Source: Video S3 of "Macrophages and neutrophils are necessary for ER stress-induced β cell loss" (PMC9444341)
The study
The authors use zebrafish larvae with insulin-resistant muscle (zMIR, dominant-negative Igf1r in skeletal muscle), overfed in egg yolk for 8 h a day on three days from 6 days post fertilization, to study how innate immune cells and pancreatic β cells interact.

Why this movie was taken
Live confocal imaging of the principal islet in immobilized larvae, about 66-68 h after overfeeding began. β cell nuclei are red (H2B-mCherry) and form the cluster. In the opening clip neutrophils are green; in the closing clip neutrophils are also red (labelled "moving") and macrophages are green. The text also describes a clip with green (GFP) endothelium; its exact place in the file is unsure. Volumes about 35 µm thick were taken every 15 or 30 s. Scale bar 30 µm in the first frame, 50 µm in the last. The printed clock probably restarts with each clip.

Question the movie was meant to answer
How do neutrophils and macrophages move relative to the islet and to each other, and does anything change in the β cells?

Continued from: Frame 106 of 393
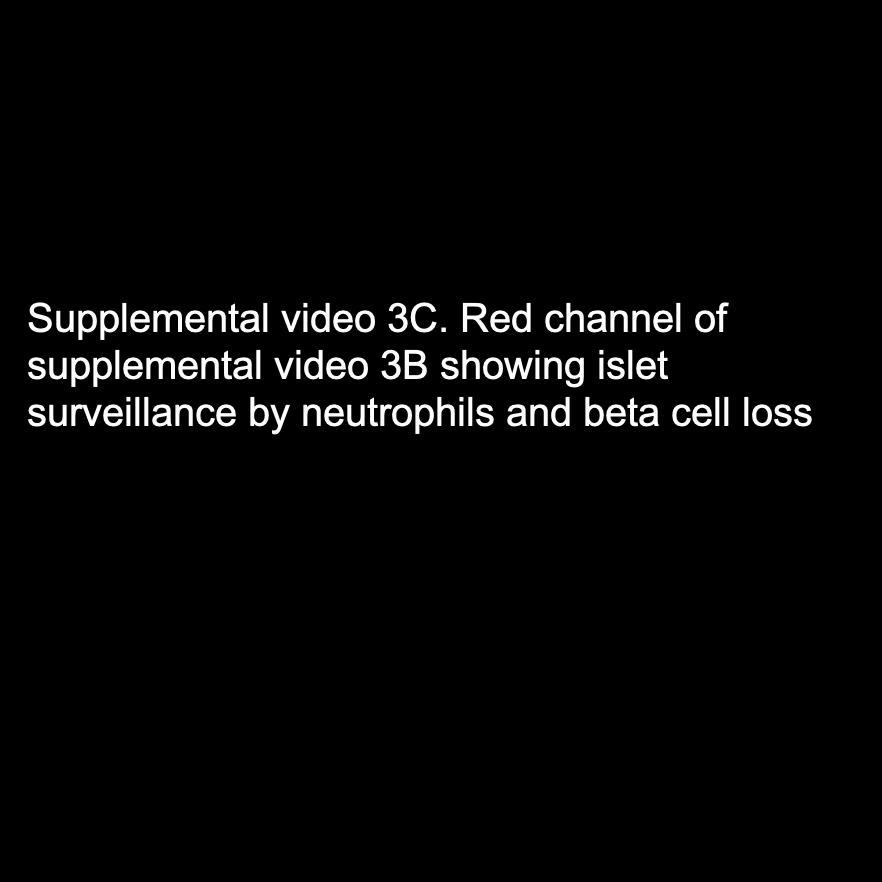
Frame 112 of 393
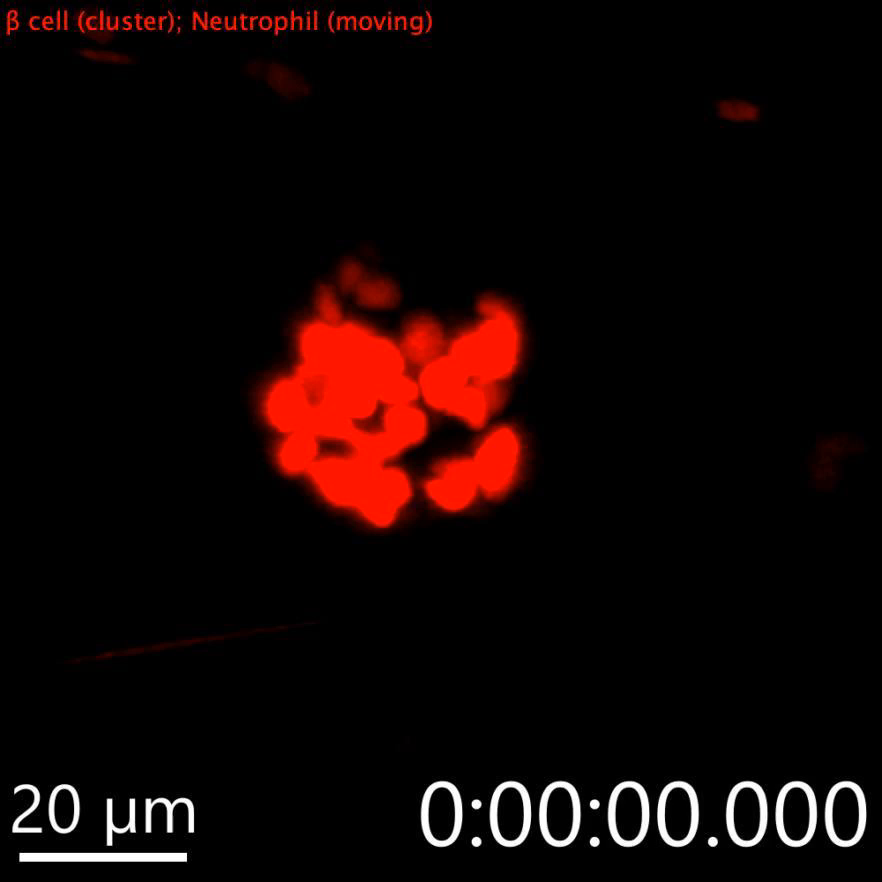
The same islet is back at clip B's starting point, now without the endothelium, so this is a baseline for judging β cell loss rather than a later biological state. The β cell nuclei form a cluster about 30 µm across, split by a dark cleft where clip B showed endothelial signal, which fits a vessel running between β cell groups.

Most nuclei are saturated and merge, so a dying cell among them could go unnoticed. Several much dimmer bodies, each roughly 4–5 µm wide, sit along one edge and at the mouth of the cleft. They could be deeper β cell nuclei, cells with less H2B-mCherry, degrading nuclei or neutrophils touching the islet; whether they move, persist or break up will help separate these.

Candidate neutrophils lie more than 20 µm away. The thin streak reaches about 30 µm when its faint ends are included, still consistent with a blood-borne cell smeared by flow.

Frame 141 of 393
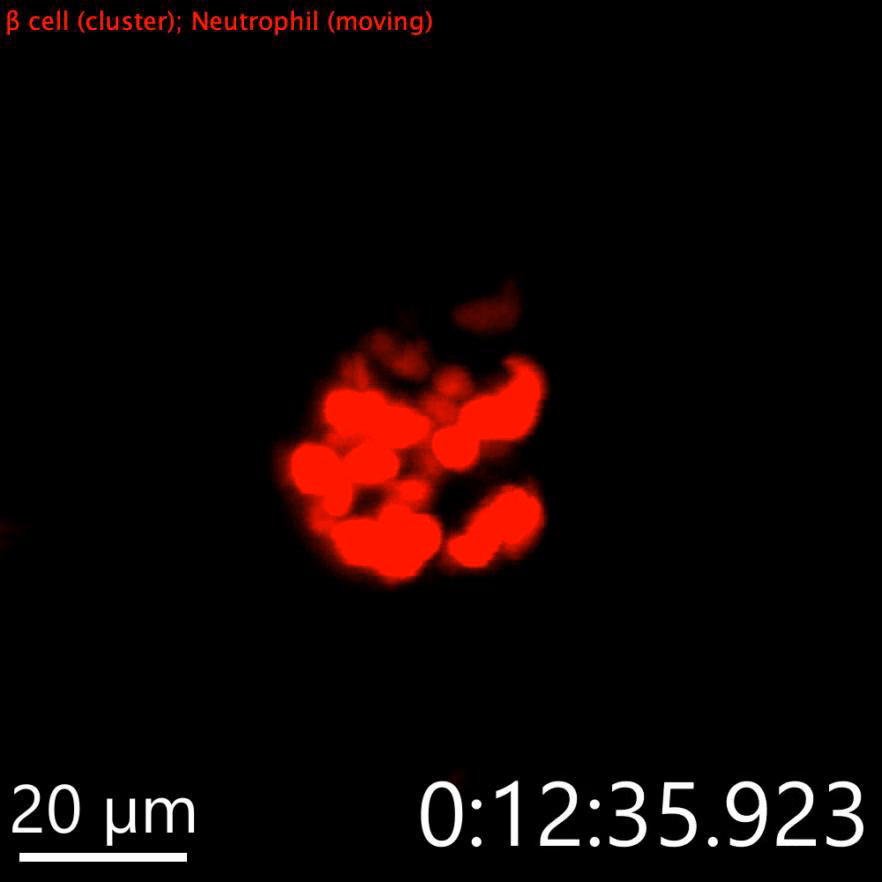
Two β cell nuclei facing each other across the cleft are candidates for the claimed loss, but death is not established. The one on the cleft's outer side dims first, to about half its brightness by 7–8 min and a quarter by 11:44. The round one on the inner side shrinks in apparent size by 6:30–8:15, is dimmer at 10:25 and falls to about two thirds by 11:44, leaving a small faint body at 12:35. Two other dim nuclei nearby hold steady from 5 to 12 min, so this is not a general fading. Chromatin breakdown in dying cells could produce it. However, clip B's endothelium beside the outer nucleus fades over much the same minutes, so a local tilt that carries this side out of the imaged depth remains a strong alternative.

The vessel neutrophil is absent at 8:15 and first appears at 8:41, after dimming has begun, and stays roughly 20 µm from the inner nucleus. A fast streak reaches the outer nucleus at 1:18, and brief bodies about 16 µm from both nuclei appear at 3:28 and 4:47. None shows sustained contact, giving no support for contact killing.

The dim bodies along the edge keep their arrangement and move with the islet, so they are probably deeper or weakly labelled β cell nuclei.

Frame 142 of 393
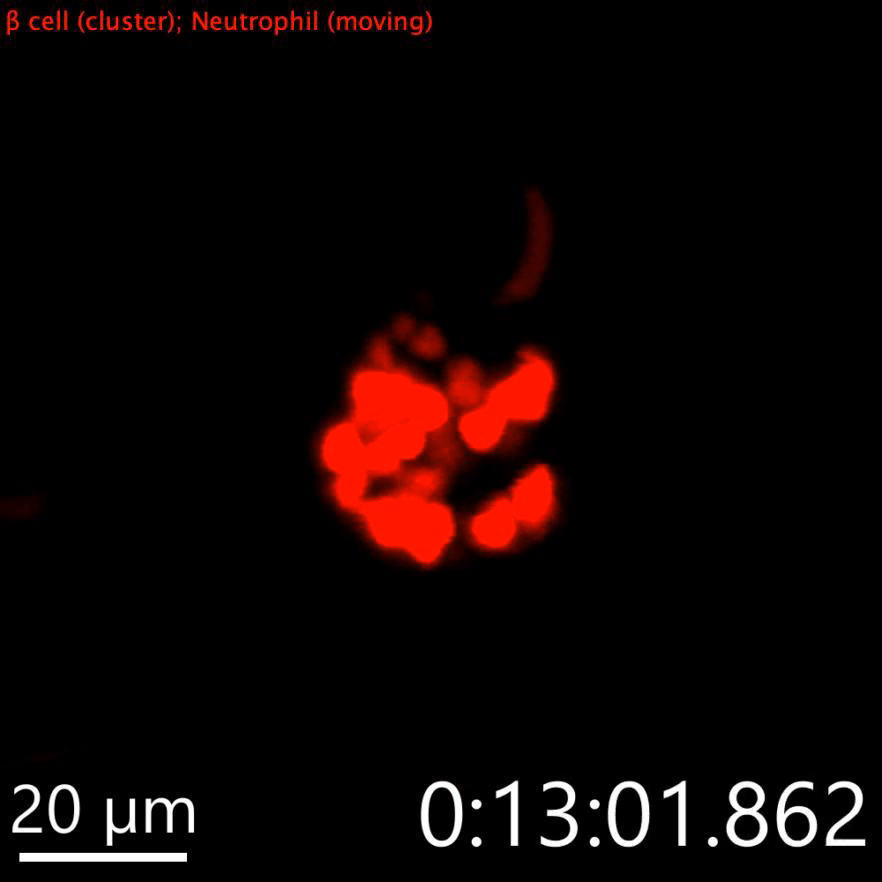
The neutrophil in the vessel leading to the islet stretches away from the β cells, replaying a step already described in clip B. Without the endothelial signal, its rear-to-front order is easier to see. The short spur at its far corner at 12:35 points the way the cell then elongates, while its near end stays roughly 6 µm from the nearest β cell nucleus. That fits a cell pushing a protrusion along a narrow bore before its body follows, though flow could also draw it out.

The candidate dying nucleus beside the cleft persists, somewhat dimmer and more diffuse, over 20 µm from the neutrophil. The islet shifts unevenly at the same time: its far side moves about 3 µm and the side nearer the cleft's mouth only about 1 µm, and neighbouring nuclei change overlap. Tissue deformation or rotation, perhaps from gut movement, could therefore explain the added dimming. No nucleus visibly fragments, so β cell loss remains unproven.

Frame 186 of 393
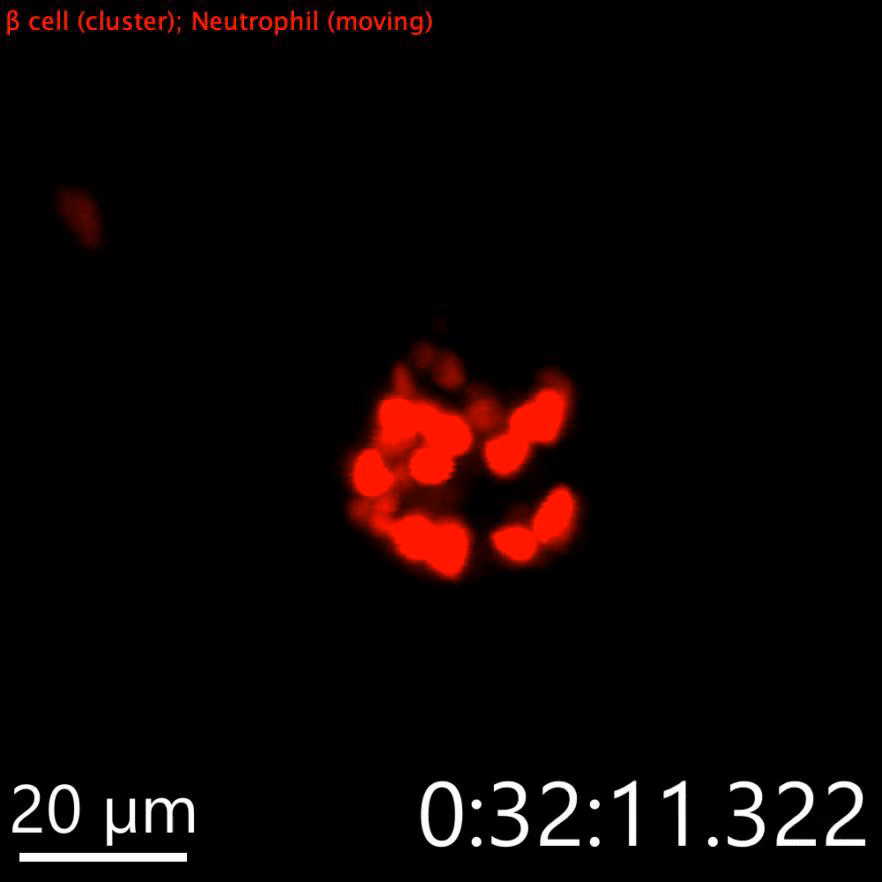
Nuclei beside the cleft fade away and a third candidate appears at the islet's outer edge, giving the first hint of nuclear breakup. The two cleft nuclei are down to haze by about 18 min and do not return. The edge nucleus, opposite the cleft's mouth, is bright and smooth through 16:04, dims by 18–20 min, and by 22:35 is replaced by a few faint bodies about 2–3 µm wide that persist to 32:11. Apoptotic chromatin condensation and breakup would fit these minutes.

Drift still competes, especially for the edge nucleus: unsaturated nuclei elsewhere in the islet lose about a quarter of their brightness at the same step near 18 min and half or more by the end, a decline hidden in the saturated ones. The fragments could then be small deeper nuclei unmasked.

The vessel neutrophil keeps stretching and shortening until 27:50 and is gone by 29:07, always more than 20 µm from the edge nucleus. A thin neutrophil curves along the border on the edge nucleus's side at 22:11, another lies beside the islet at 29:07 and one overlaps the border at 30:00, all after that nucleus dimmed. No visible neutrophil contact therefore precedes the dimming; soluble signals or stress within the β cells remain possible.

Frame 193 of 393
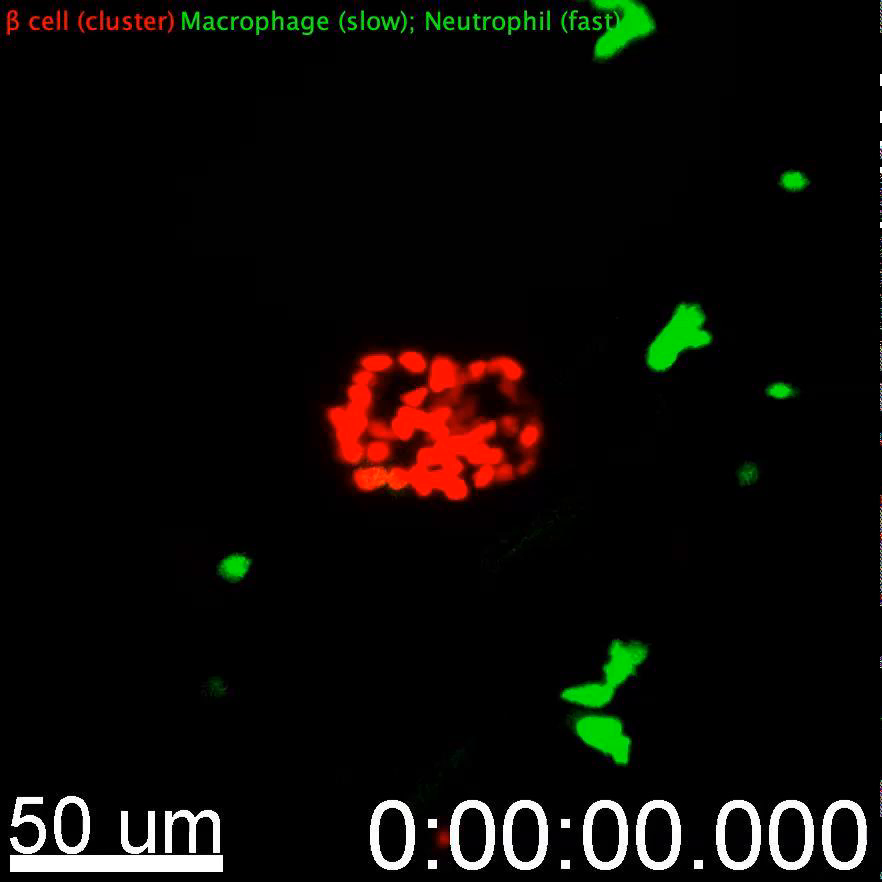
Clip D shifts the question to whether macrophages prepare the way for neutrophils: its title claims that neutrophils visit an islet site where a macrophage stopped earlier. In other settings, macrophages at stressed tissue can release chemokines and IL-1β that attract neutrophils, but sequential visits could also arise if both cell types follow the same vessel or distress signal.

At time zero no macrophage has clearly reached the islet. Macrophages and neutrophils share one channel here, so only speed separates them. The large, lobed cells, one about 20 µm long and roughly 25 µm from the islet and a group about 50 µm away, are probably macrophages. The compact bodies, 6–7 µm across, could be rounded neutrophils. A weak leukocyte-channel signal overlies nuclei on one islet edge; bleed-through or a cell at another depth could explain it.

The β cell nuclei form a cluster about 50 by 34 µm around unlabelled spaces. Their different arrangement suggests another islet, so this says nothing about the fate of clip C's candidate dying nuclei.

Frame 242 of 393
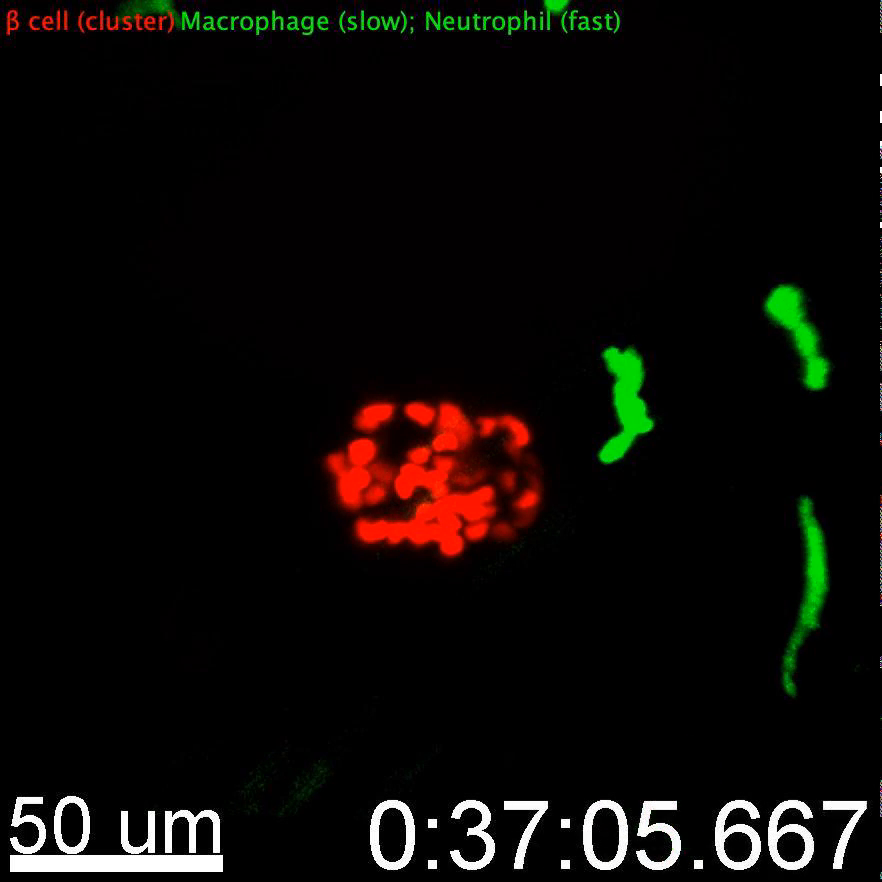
A slow leukocyte, almost certainly a macrophage, crosses the islet from one side to the other, and fast cells, probably neutrophils, visit while it is there and on ground it has left. Its signal strengthens among β cell nuclei along one edge, branches there at 6:03, lies between β cell groups at 12:06–18:10, stretches along the opposite edge by 24:59 and loses contact soon after 31:46. It can be followed in every volume, so it is one cell moving about 1.8 µm/min, probably sampling β cell surfaces; the combined depths cannot prove it is inside the islet.

Fast cells overlap or touch the islet for one 45 s volume each: 5:17, 9:04, 12:06, 14:22, 17:24, 20:25, 29:30 and 34:48. The one at 14:22, curved and about 19 µm long, lies on the edge the macrophage held until about 9:50, and the one at 34:48 partly overlaps ground left about ten minutes earlier. Those fit the claimed order. Others do not: the 5:17 cell visits a site before the macrophage reaches it, so a vessel used by both could explain the pattern as well as macrophage signals.

The β cells show no clear nuclear loss or visible engulfment. The islet shifts about 12 µm, and small changes in nuclear overlap and brightness could reflect depth.

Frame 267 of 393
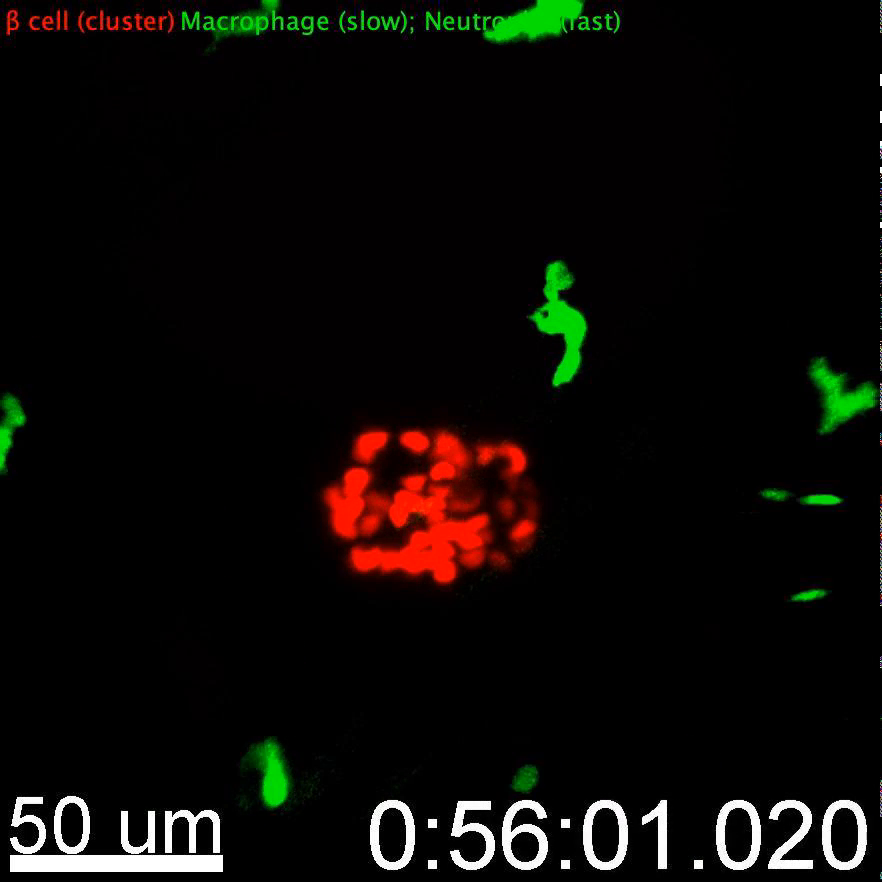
Neutrophils now visit parts of the islet that the macrophage has vacated, which supports the claimed order. Fast cells overlap β cell nuclei for one volume each at 38:35, 44:38 and 52:12. All three lie largely or partly on ground the macrophage covered earlier, about 17, 20 and 44 minutes before; the 44:38 cell, about 11 µm long, falls almost wholly within it. In other settings macrophages leave chemokine or debris cues that neutrophils follow, but the macrophage had covered about a third of the islet, earlier visits came before it or elsewhere, and a shared vessel could bring both, so three visits do not establish recruitment.

The macrophage itself skirts the islet without visible contact. Its gap from the nearest β cell nucleus widens to about 22 µm by 40:07, then narrows again as it extends an arm back toward the islet after 52 min. Its body advances about 1.5 µm/min while its branches change shape, probably actin-driven surveillance. A small unlabelled hole in it could be a vacuole or a gap between branches, and is not evidence that it engulfed a β cell.

Thin slivers at 56:01, well away from the islet, may be fast blood-borne neutrophils crossing during scanning. The β cell nuclei keep their arrangement, without clear loss.

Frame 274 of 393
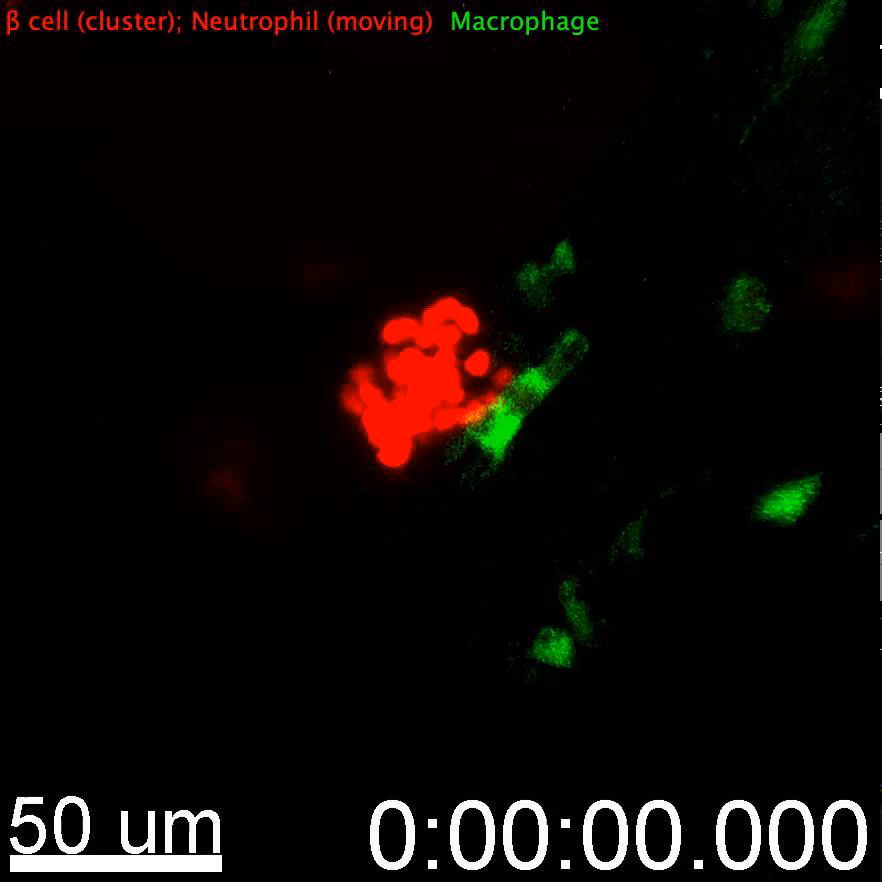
Clip E opens with a macrophage already at the islet, so its arrival is not seen, but the claimed order can now be tested: macrophages carry their own marker instead of being told from neutrophils by speed. The cost is that neutrophils share the β cells' channel, so one touching the cluster could pass for a nucleus until it moves.

Macrophage signal stretches about 45 µm along one islet border and overlaps the β cell nuclei there, as one elongated cell or two end to end. That straight course could follow a vessel or tissue boundary. Several other macrophages lie on the same side, which could reflect a local signal or simply where they reside.

Small, dim bodies beside the contact could be deeper β cell nuclei, degrading nuclei or neutrophils. Faint, blurred signals more than 20 µm away may be out-of-focus neutrophils; no definite one is at the islet. The rearranged cluster, about 35 by 40 µm, is probably another islet, so this is a separate test of the order that clip D suggested.

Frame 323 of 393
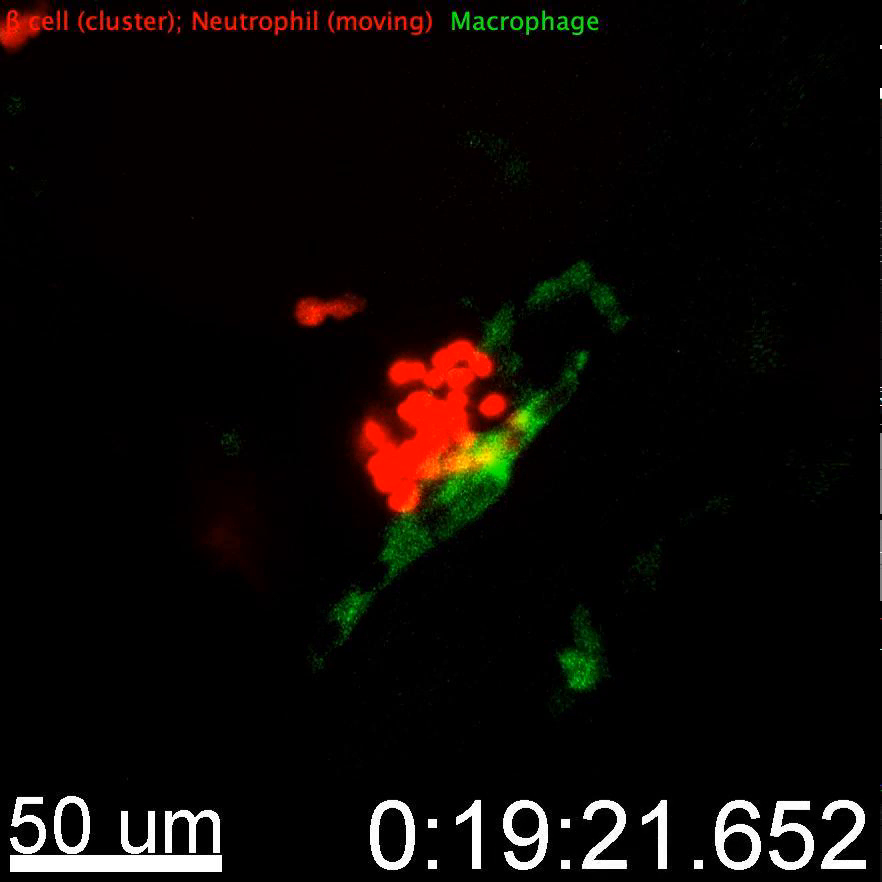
Macrophages hold a long contact along one islet border, and a neutrophil briefly visits that contact. At 11:51 a neutrophil about 16 µm long overlaps the macrophage band beside the β cells; it is absent in the volumes 24 s before and after, so it passed rather than lodged. At 18:33 another lies at the outer side of the band, about 8 µm from the nearest β cell nucleus, and is gone in the next volume. The macrophages were there first, which fits the claimed order, but the speed of the visits suits cells carried in or along a vessel that the macrophages line.

The resident macrophage signal overlaps β cell nuclei throughout and forms a band about 95 µm long by 19:21, probably several cells in line. Much of its apparent growth before 9:52 may be a depth change, because macrophages farther away fade meanwhile. A thin macrophage, about 25 µm long, reaches the islet's edge at 6:19, is some 16 µm away by 9:52, compact and star-shaped by 13:02 and gone by 16:11, as if it pulled in its tail and moved on or left the imaged depth.

A second neutrophil stays about 15 µm from the islet, opposite the band, changing shape slightly. Not all neutrophils here are in fast transit. No engulfment or clear nuclear loss is evident.

